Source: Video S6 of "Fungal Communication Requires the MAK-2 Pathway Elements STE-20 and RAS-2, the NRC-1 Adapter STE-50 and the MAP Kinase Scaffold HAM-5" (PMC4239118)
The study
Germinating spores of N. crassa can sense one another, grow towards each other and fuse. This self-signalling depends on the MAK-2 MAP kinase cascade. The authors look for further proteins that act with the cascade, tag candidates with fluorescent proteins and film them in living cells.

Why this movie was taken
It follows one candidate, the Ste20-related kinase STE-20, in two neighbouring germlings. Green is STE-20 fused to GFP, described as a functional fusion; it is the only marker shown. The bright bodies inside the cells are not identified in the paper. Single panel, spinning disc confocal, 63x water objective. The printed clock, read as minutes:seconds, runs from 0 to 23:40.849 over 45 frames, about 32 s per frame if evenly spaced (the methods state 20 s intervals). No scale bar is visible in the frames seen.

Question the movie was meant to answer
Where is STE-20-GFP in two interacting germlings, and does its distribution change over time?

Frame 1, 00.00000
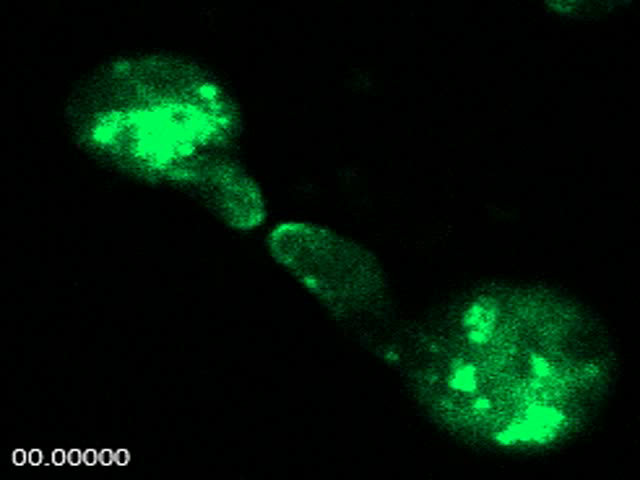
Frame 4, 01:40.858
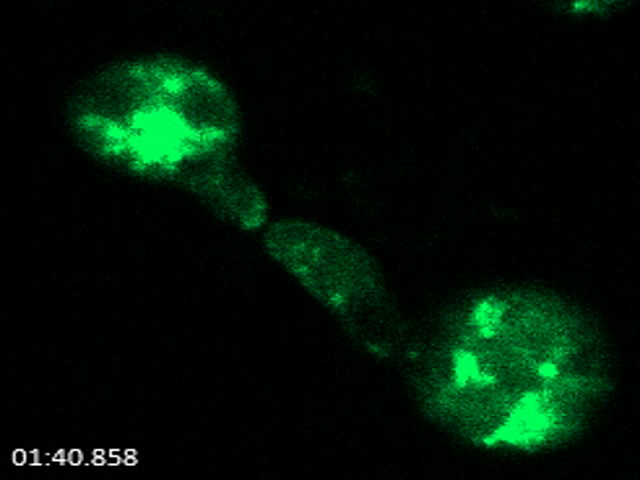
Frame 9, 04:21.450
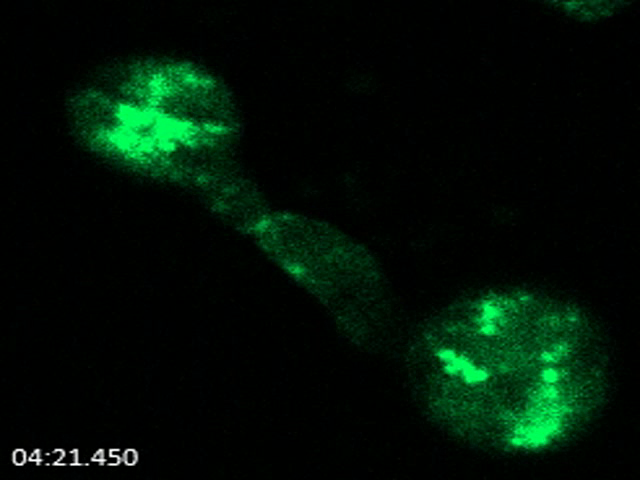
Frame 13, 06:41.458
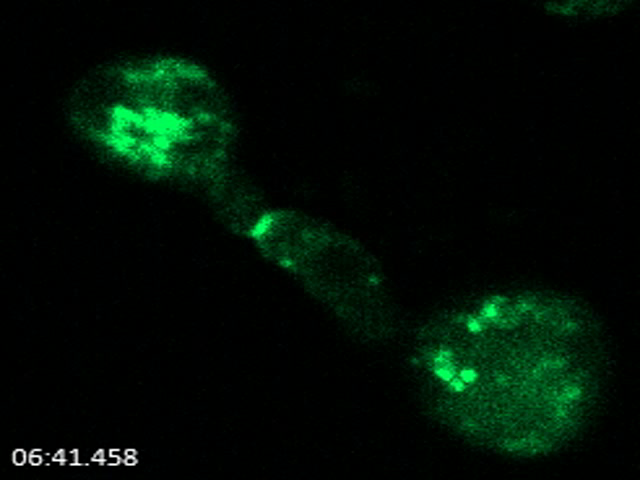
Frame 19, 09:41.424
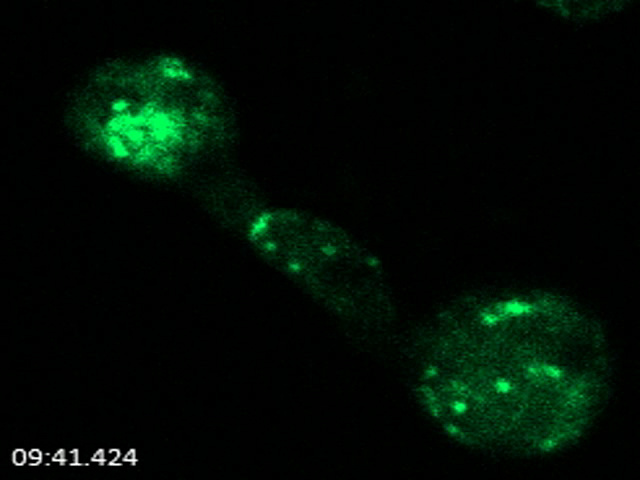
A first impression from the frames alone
One tip drops its STE-20 cap before contact while the partner keeps its own. Frames: both tips carry STE-20-GFP at 0:00. The larger germling's cap narrows to a small spot facing the partner by 01:20 and is gone 20 s later. The partner keeps a crescent until about 04:00. Established: MAK-2 and SO take turns at paired tips during homing. Inference: this may be part of one turn of STE-20 alternation caught late, or a one-sided release that assigns each cell a role before touching. The partner shows no matching gain, so neither reading is secure.

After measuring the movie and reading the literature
One fungal tip briefly loses its kinase cap
In the one pair of fungal germlings filmed, one of the two facing tips lost its cap of the kinase STE-20 for at least 42 seconds around contact while the other kept its own; the cause is untested, and caps on lone hyphal tips also flicker, though usually more briefly.

First, what could not be tested: there is one pair, one focal plane, no contact marker and no second movie of STE-20 in pairs. Contact, turn-taking and role assignment are therefore untested.

What is seen: two Neurospora germlings face each other and both tips start with cortical STE-20-GFP. In 1 of these 2 tips, the lower-right one, the cap fades, narrows to a patch facing the partner by 01:20 and is gone at 01:40. Its peak over cytoplasm runs 5.05, 3.07, 2.45, 1.10, 0.70 over frames 1-5; a wider band falls from 1.07 to 0.65 in the last 20 s step. It is absent in two frames, at least 42 s. The partner's cap persists relative to its cytoplasm, though its raw signal also falls (79 to 51) and its band was not above its inner zone in frames 1-2.

Whole-field signal falls 6% in that step and outlines and conidial texture are steady, so a global artefact is unlikely. Against this, the lower tube's own texture correlation dips to 0.37, so a local tilt remains possible. 'Before contact' is not shown: a dark line persists to frame 5, but it includes two cell walls, and DIC at time zero shows tips almost touching.

Afterwards a bright plate forms at the junction by 05:20-06:40. Light cannot separate whose signal it is, so recovery of the lost cap is not shown.

Neither proposed meaning is supported. STE-50 and HAM-5 alternate, one tip on and the other off; here both caps coexist in frames 1-3 and the partner gains nothing. The best comparison is Video S8: 2 of 3 hyphal tips with no partner in view dip to near or below cytoplasm level within 10-30 s, with weak correlation between tips. I infer cap flicker at about 45%. Duration counts against it: S8 dips below 1.0 last one frame, and runs near 1.1 about 20 s, shorter than here. S8 is also mature hyphae, not germlings. A focal tilt (0.22) or contact-linked release (0.2) is not excluded.

The paper calls STE-20 'stable' at both tips and Figure 5A skips from 00:00 to 05:45. The nearest other work read describes very dynamic CDC-42 and RAC caps in new branches and EOP-1 oscillating even in lone germlings. What is new is a small, unreported exception to 'stable', in one tip. No report of it was found in the searches. Z-stacks of many pairs and lone germlings would settle it.

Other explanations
(1) Cap leaving the focal plane or tip tilting: 0.22. For: single plane, lower-tube texture correlation dips to 0.37, cap off-axis in frame 1. Against: outline and conidia barely change. Needed test: z-stack; cannot be run. 
(2) One-sided, contact-linked release, with or without role assignment: 0.2. For: longer and more graded than S8 dips, timing near contact. Against: n=1; no contact marker; no readout of role; the partner also weakens in raw signal. Needed: many pairs and lone germlings; cannot be run. 
(3) Half-turn of a MAK-2/SO-like alternation: 0.1. For: STE-20 binds the module; paper gives 3-5 min periods. Against: both tips carry caps together in frames 1-3, unlike S1/S2; no reciprocal gain; under one cycle. 
(4) Bleaching or display: 0.03. One of two adjacent tips falls below its own cytoplasm.

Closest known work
Nearest: PMC4239118 (source, passages and Fig 5 read): same movie, STE-20 called stable at both tips; left as new is only the unmentioned loss at 1 of 2 tips. 
PMC3210136 (passages read): CDC-42 and RAC crescents at germling tips and new branches, 'very dynamic' in branches; PAK kinases named as potential effectors. Same: dynamic polarity caps. Differs: no STE-20, no pairs. 
PMC13075794 (passages read): EOP-1 is recruited and released at about 8 min in paired and isolated germlings, alternating between partners. Same: release without a partner is possible. Differs: other protein, regular long period, reciprocal in pairs. 
PMC4238974 (passages read): HAM-5 scaffold; mentions STE-20 only by citation. 
PMC6455062 (review, passages read): cites Lichius 2014, that inhibiting RAC-1 stops MAK-2 oscillation; that paper was not found or opened. 
PMC7464287 (not opened): Cdc42 tip oscillation modelling in fission yeast.

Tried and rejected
Apparent alternation in frames 6-9 was set aside because the position of the split between cells decides which gets the junction signal; for the same reason my earlier statement that the lost cap is reversible within a minute is withdrawn. A common focus shift explaining all S8 dips was tested by correlation between tips (0.13-0.31) and is not the main cause, although it may add to some. Registration of the upper conidium drifts with its bright bodies and was not used; whole-frame shift is <1 px through frame 9. Dominant bleaching was rejected.

